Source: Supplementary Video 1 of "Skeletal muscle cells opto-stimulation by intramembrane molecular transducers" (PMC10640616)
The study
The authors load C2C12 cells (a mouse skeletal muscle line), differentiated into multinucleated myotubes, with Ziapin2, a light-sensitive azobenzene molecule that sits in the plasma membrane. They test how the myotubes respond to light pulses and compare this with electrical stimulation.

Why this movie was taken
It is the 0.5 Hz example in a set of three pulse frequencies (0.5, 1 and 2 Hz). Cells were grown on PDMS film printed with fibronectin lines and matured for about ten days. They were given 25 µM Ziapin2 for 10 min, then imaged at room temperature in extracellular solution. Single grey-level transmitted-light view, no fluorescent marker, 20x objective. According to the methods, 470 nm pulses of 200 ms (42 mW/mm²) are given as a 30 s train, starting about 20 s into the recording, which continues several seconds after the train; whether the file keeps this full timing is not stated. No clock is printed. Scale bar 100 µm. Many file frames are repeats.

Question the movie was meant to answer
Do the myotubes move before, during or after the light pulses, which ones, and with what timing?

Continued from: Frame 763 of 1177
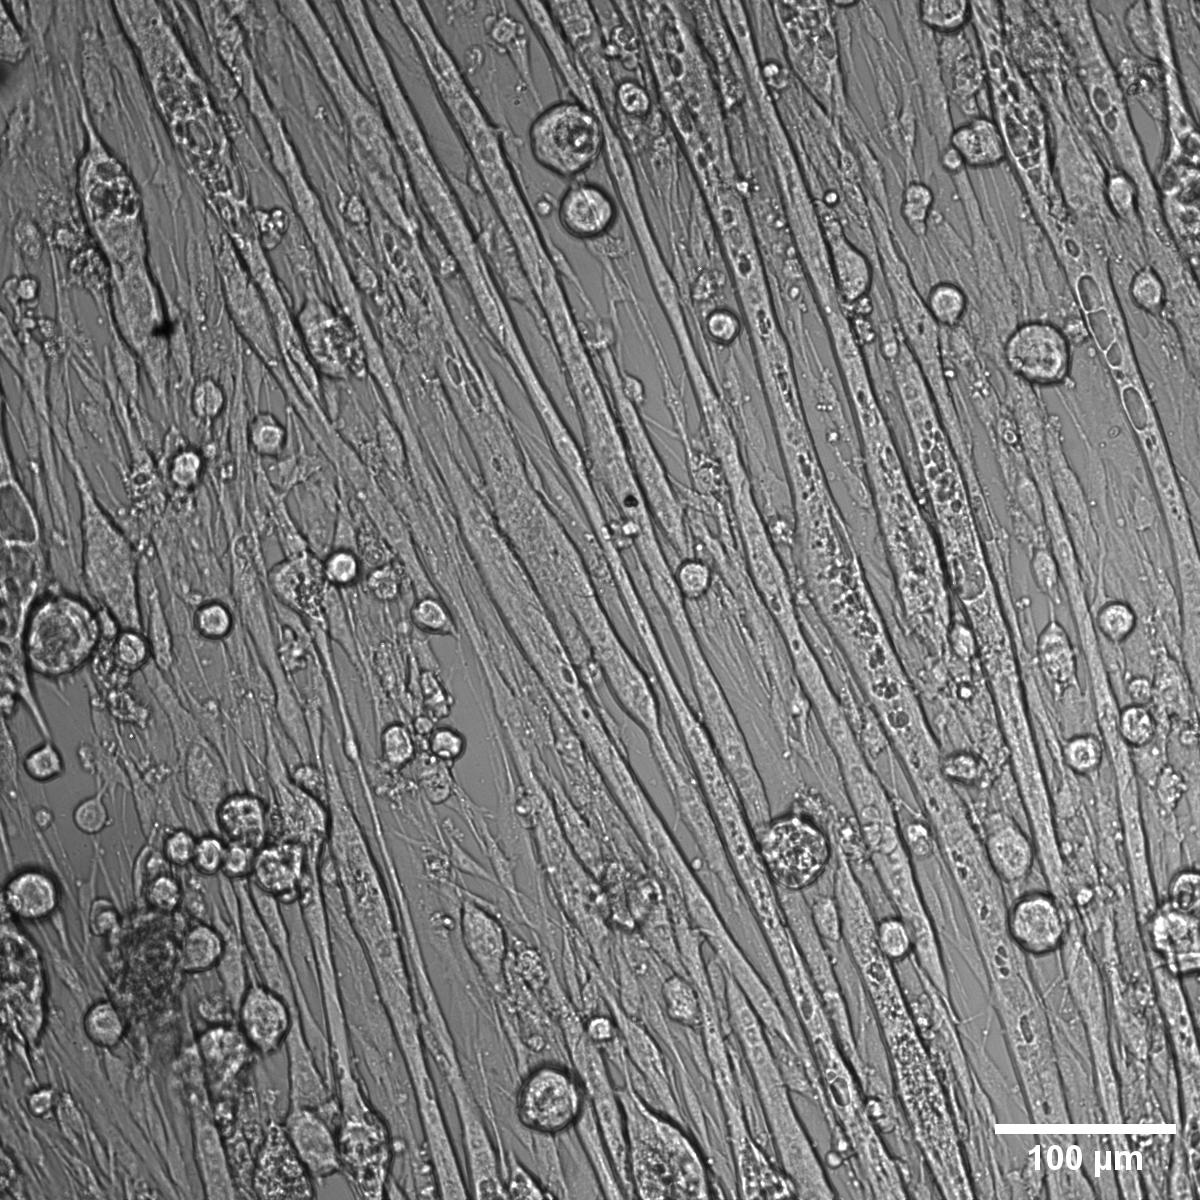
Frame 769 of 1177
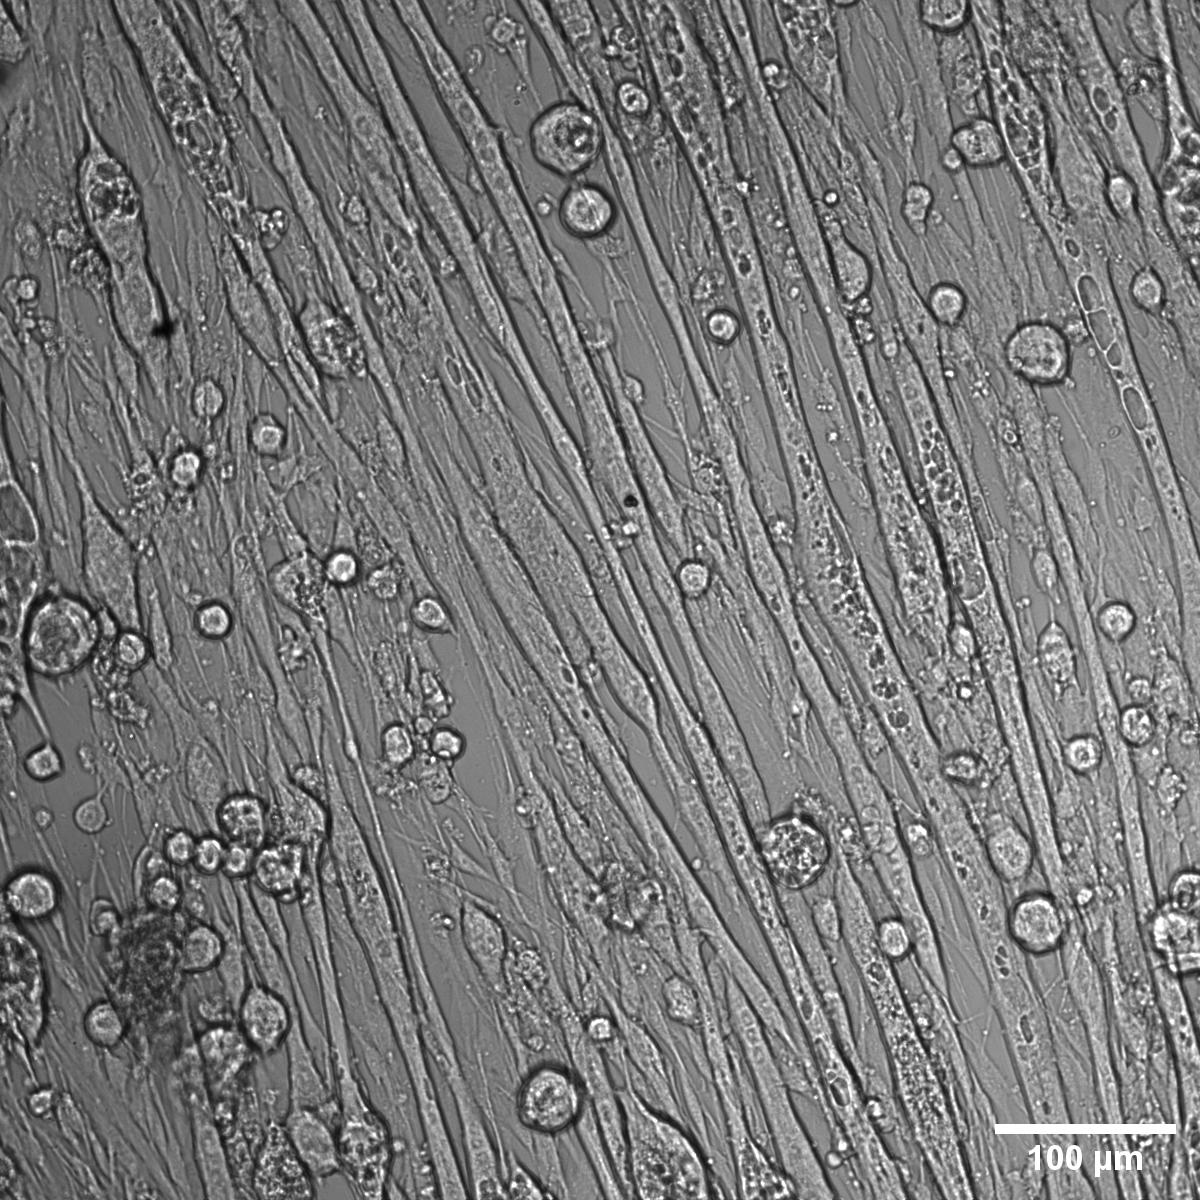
The tenth pulse falls in this very short interval, and the myotubes go from rest to the first part of a contraction. While the light is on, for about 0.2 s, the broad central myotube with its paired vacuoles and the broad one beside the rounded cluster stay in place; as the light ends they start to pull along their length.

This gap between light and movement is informative. In cardiomyocytes loaded with Ziapin2, light first hyperpolarizes the membrane and the depolarization that fires the action potential follows (PMC9984557). A similar sequence would hold Cav1.1 closed early in the pulse and delay calcium release, probably adding to the short time the filaments need to develop tension. A trigger at light-off is an equally good reading, because the pulse length is fixed. Either way the contraction follows the light, and no movement of the main responders precedes it.

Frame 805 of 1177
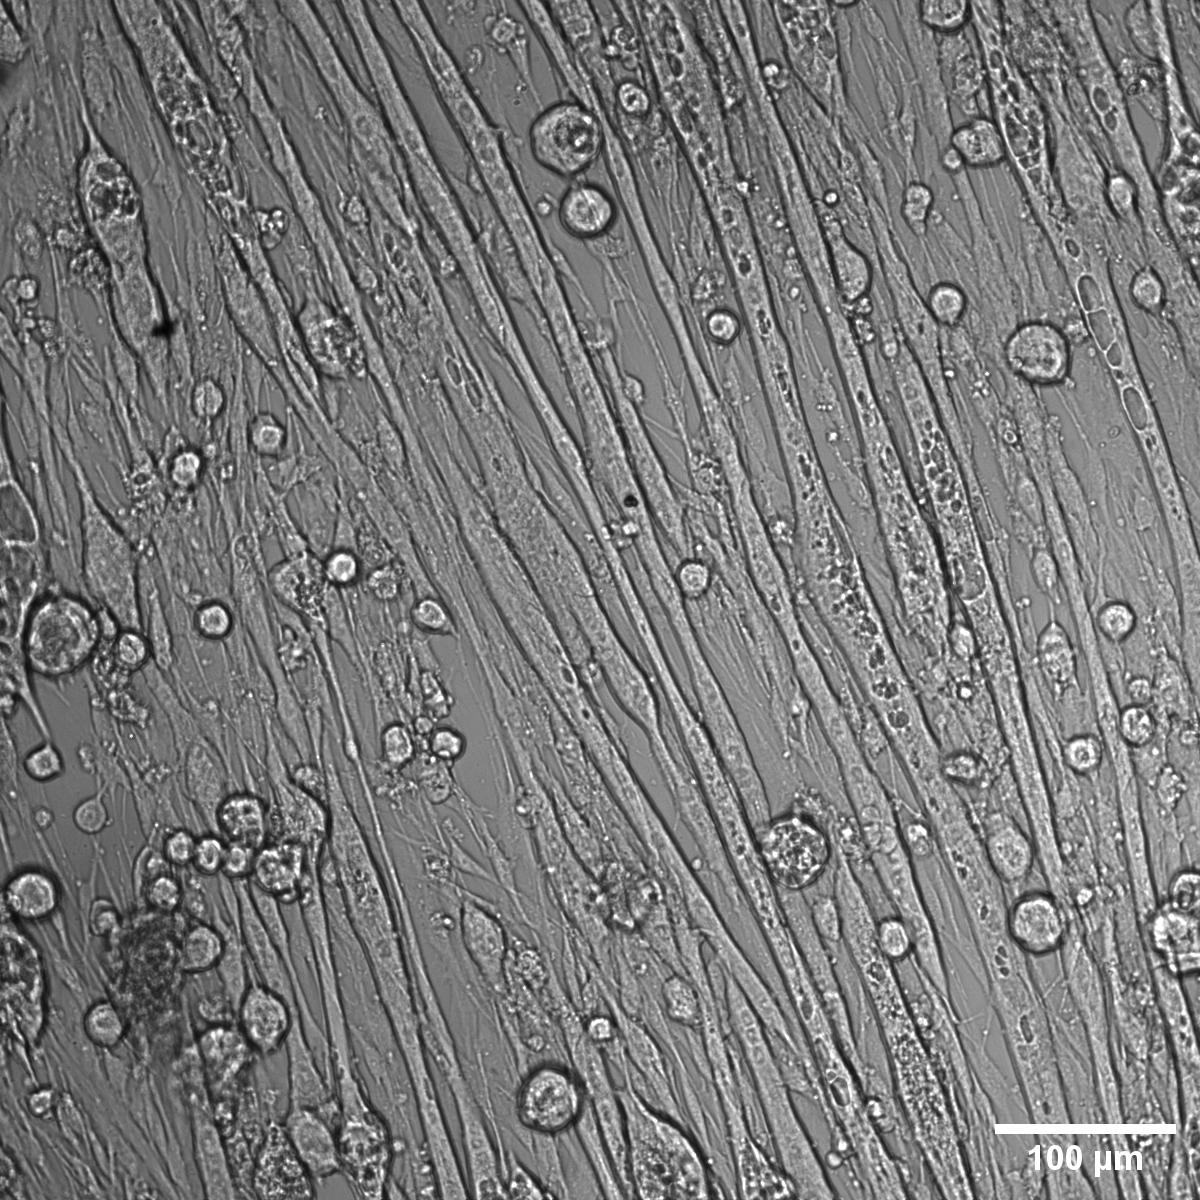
The tenth contraction peaks and relaxes, and the eleventh pulse is on by the end of the interval. Beside the rounded cluster the broad myotube slides along its axis by about 2.9 µm and returns, while the slender myotube next to it follows by only about 0.35 µm. The central myotube shortens by the same amount as before.

The response has kept its size through two-thirds of the train, so the supply of releasable calcium and ATP is evidently not limiting at this rate. No additional myotube is recruited either: the vacuolated fibres on the far side are as still as at the start. If the weak responders were merely below threshold, repeated pulses have not brought them over it. The relaxed position of the central myotube continues to creep, to about 1.7 µm from where it began, so rest between twitches is not a full return to the original length.

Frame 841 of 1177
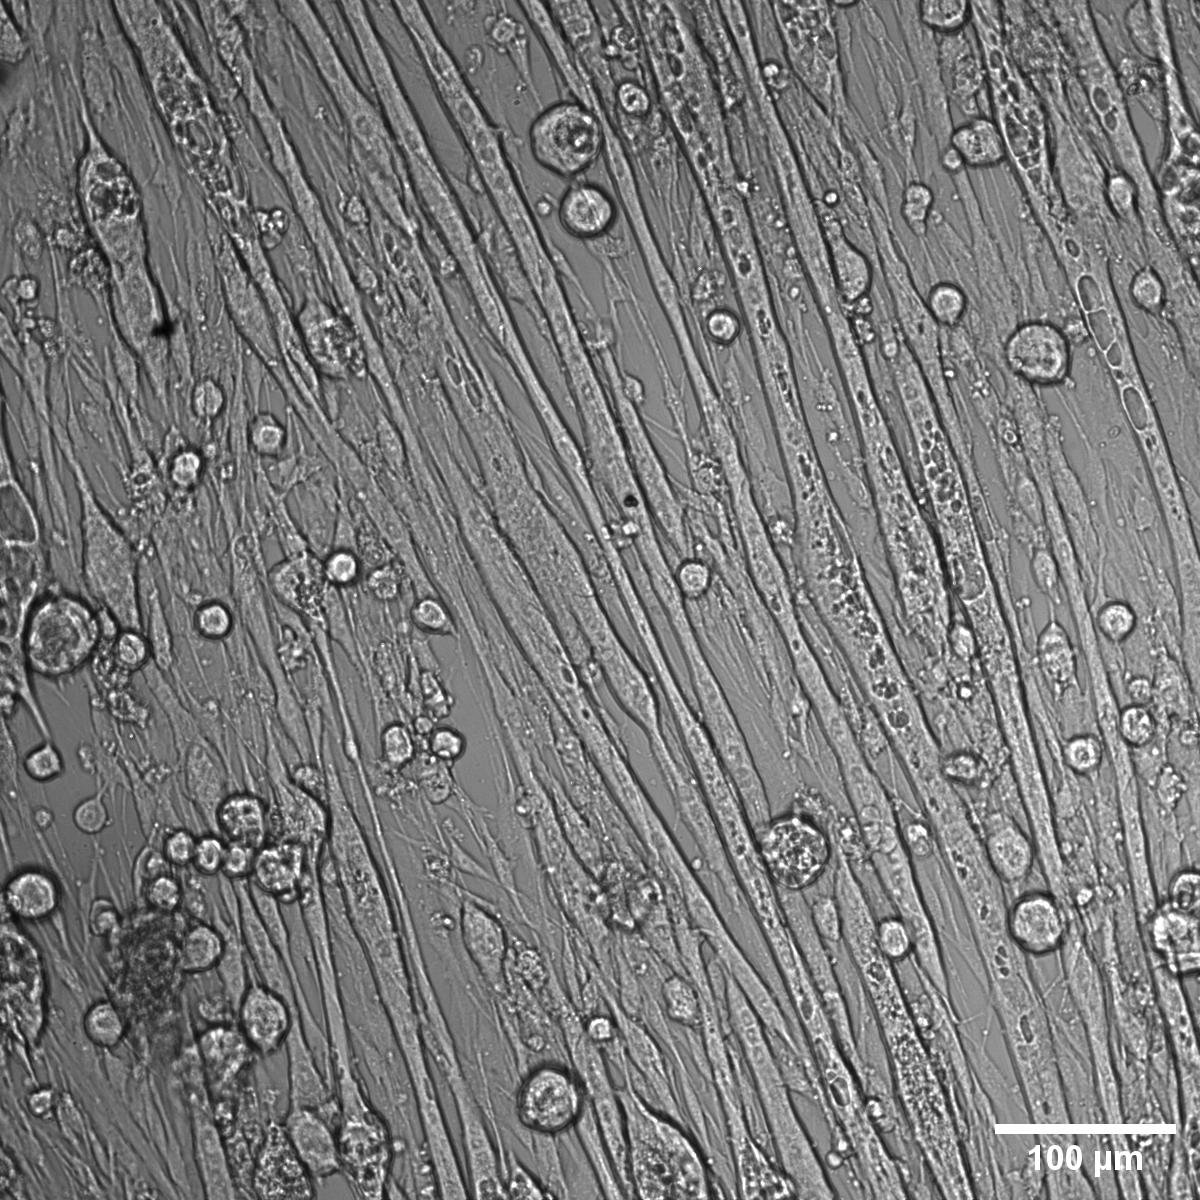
The eleventh twitch follows its pulse in the same myotubes, with the twelfth light beginning as the interval ends. The broad myotube beside the rounded cluster and the central one move by about 2.7 and 3.6 µm and relax within about half a second, while the slender myotube, the bent cell and the processes in the gap move slightly with them.

Fatigue or depletion of stores can be set aside for this train, because the size of the twitch has not fallen. The cells also show no swelling or blebbing as they continue to work, so repeated light with Ziapin2 in the membrane does not visibly damage them over this time. The far-side myotubes remain still. They share the same light and medium, so the difference probably lies in the cells, such as in Ziapin2 uptake, resting potential, Cav1.1–RyR1 coupling or sarcomere assembly; the frames do not decide between these.

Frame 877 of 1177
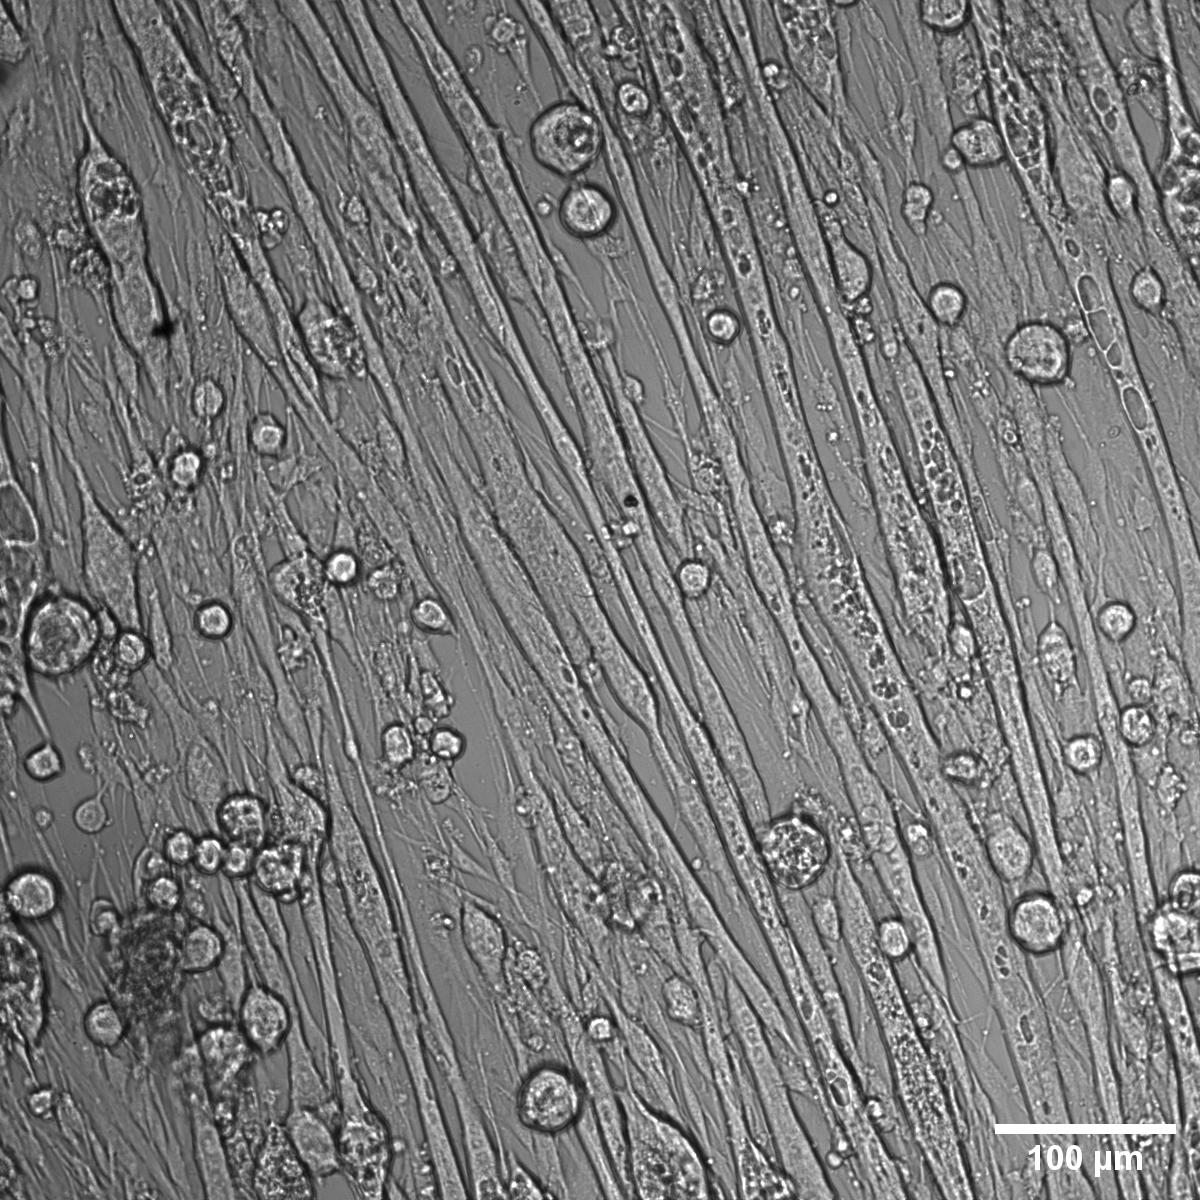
The myotubes contract for the twelfth time. In the long parallel group, the broad central fibre is drawn in from both ends toward a point between the paired vacuoles and the small rounded cell resting on it: the vacuole end moves about 1.1 µm one way and the far part about 3.7 µm the other. Such opposed movement within one fibre is the mark of its own sarcomeres shortening, since a cell that was only dragged would move one way.

The unequal travel suggests that the two ends are held with different firmness, or that sarcomeres are better assembled in one part. The segment shortens by 2–3 percent, modest for muscle but expected of a fibre tethered along its length. Neighbouring rounded cells and debris ride with it. After the twitch the fibre is still until the interval ends, so no second contraction is triggered within the cycle.

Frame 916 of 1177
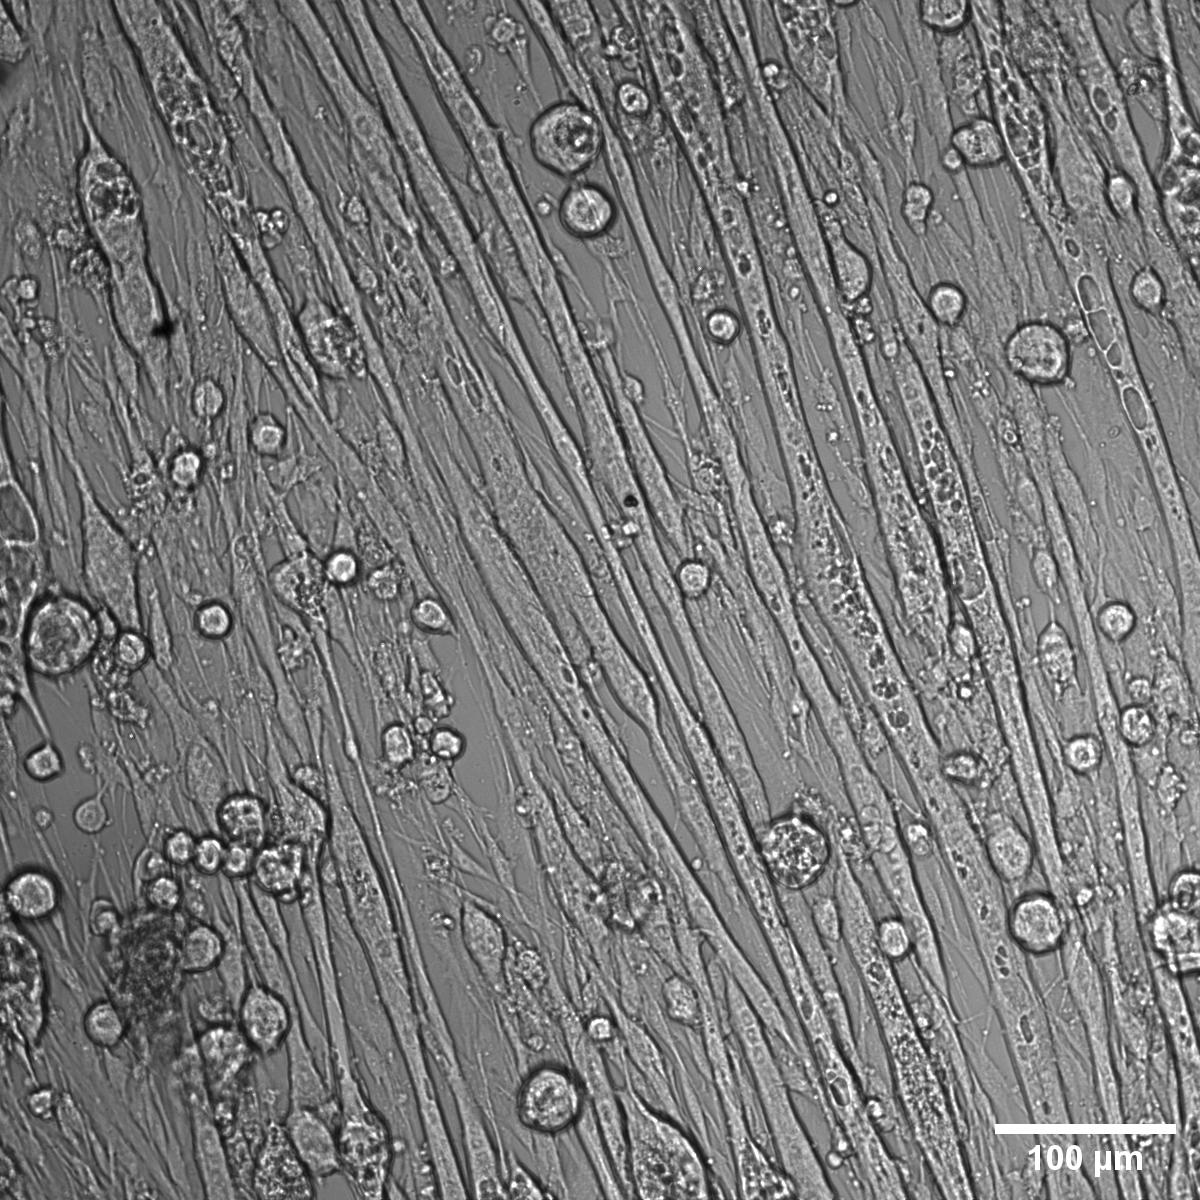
The thirteenth pulse and its twitch fall within this stretch, and the responding myotubes are back at rest before it ends. The broad myotube beside the rounded cluster moves about 2.9 µm and the central one about 4 µm, both starting as the light goes off, while the slender myotube and the spindle-shaped cell in the gap are only nudged.

The excitability of the responders is therefore intact. Cultured myotubes often rest more depolarized than adult fibres, which inactivates many sodium channels; a preceding hyperpolarization by light could in principle release some of them and help the cell fire afterwards. That would fit a contraction that waits for the end of the pulse, but it is a guess, since nothing here reports voltage. A resting potential that is too positive could equally explain the far-side myotubes that never move.

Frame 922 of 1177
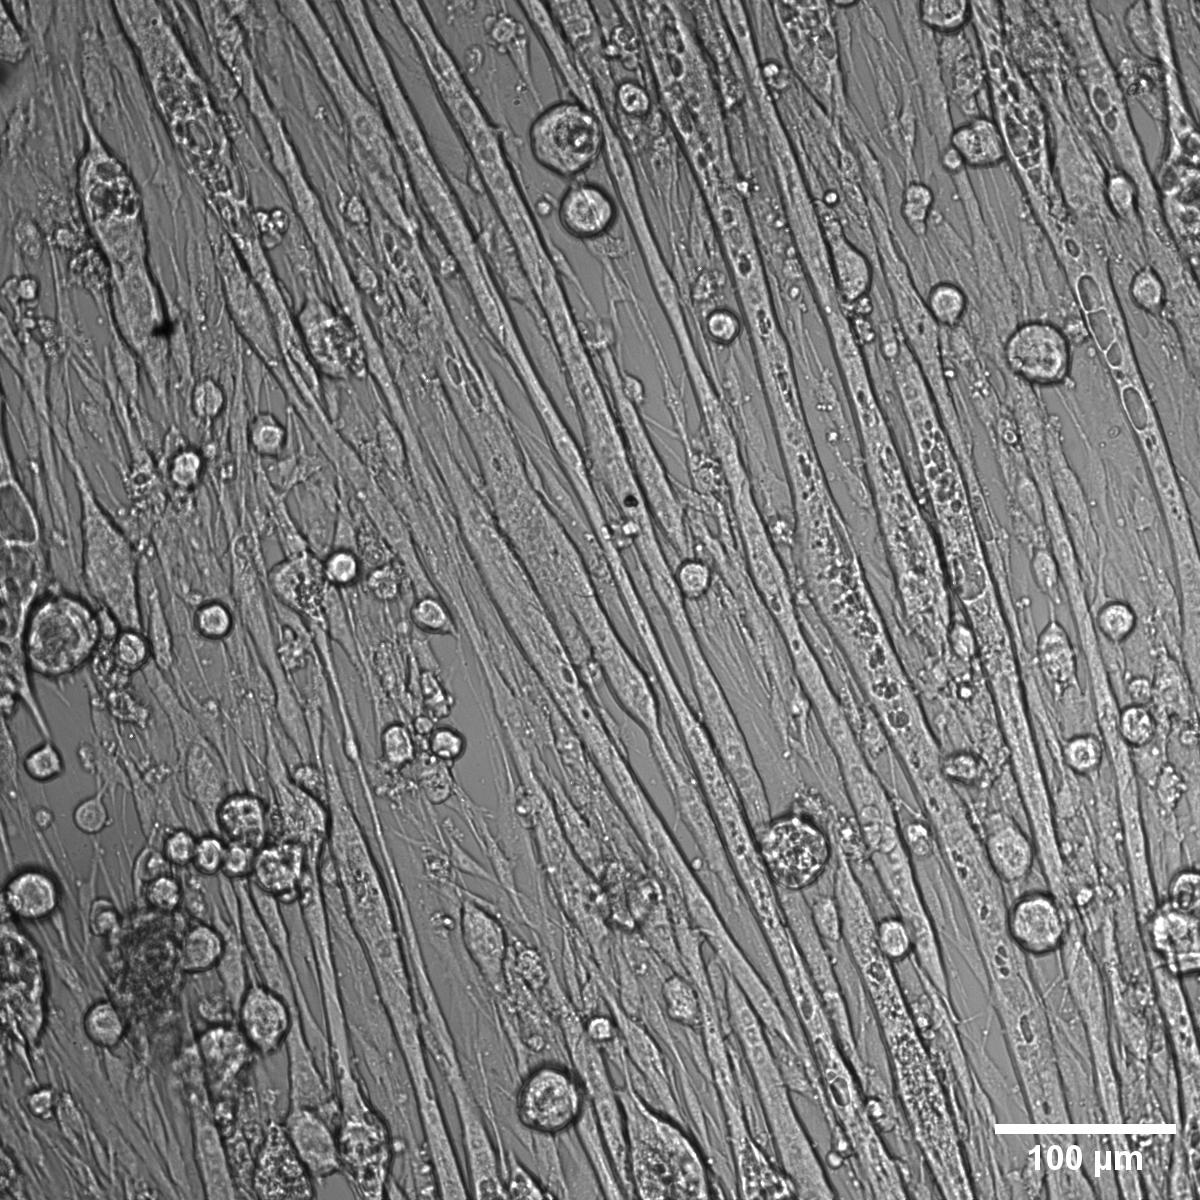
The fourteenth pulse switches on in this very short interval, and the main responding myotubes are still at rest while it shines. The broad myotube beside the rounded cluster, the slender one next to it and the broad central fibre keep their positions through nearly all of the lit period, just as they did before the earlier twitches.

The stillness is the latent part of the response and not a failure. During it Ziapin2 should be changing shape and lowering membrane capacitance, and the first effect on voltage is probably a hyperpolarization, which cannot open RyR1 through Cav1.1. On the pattern of the previous thirteen pulses, contraction is due as the interval ends. The stretch also shows that no slow relaxation from the last twitch is still in progress, so the cells meet each pulse from an almost steady, though slightly shortened, resting length.

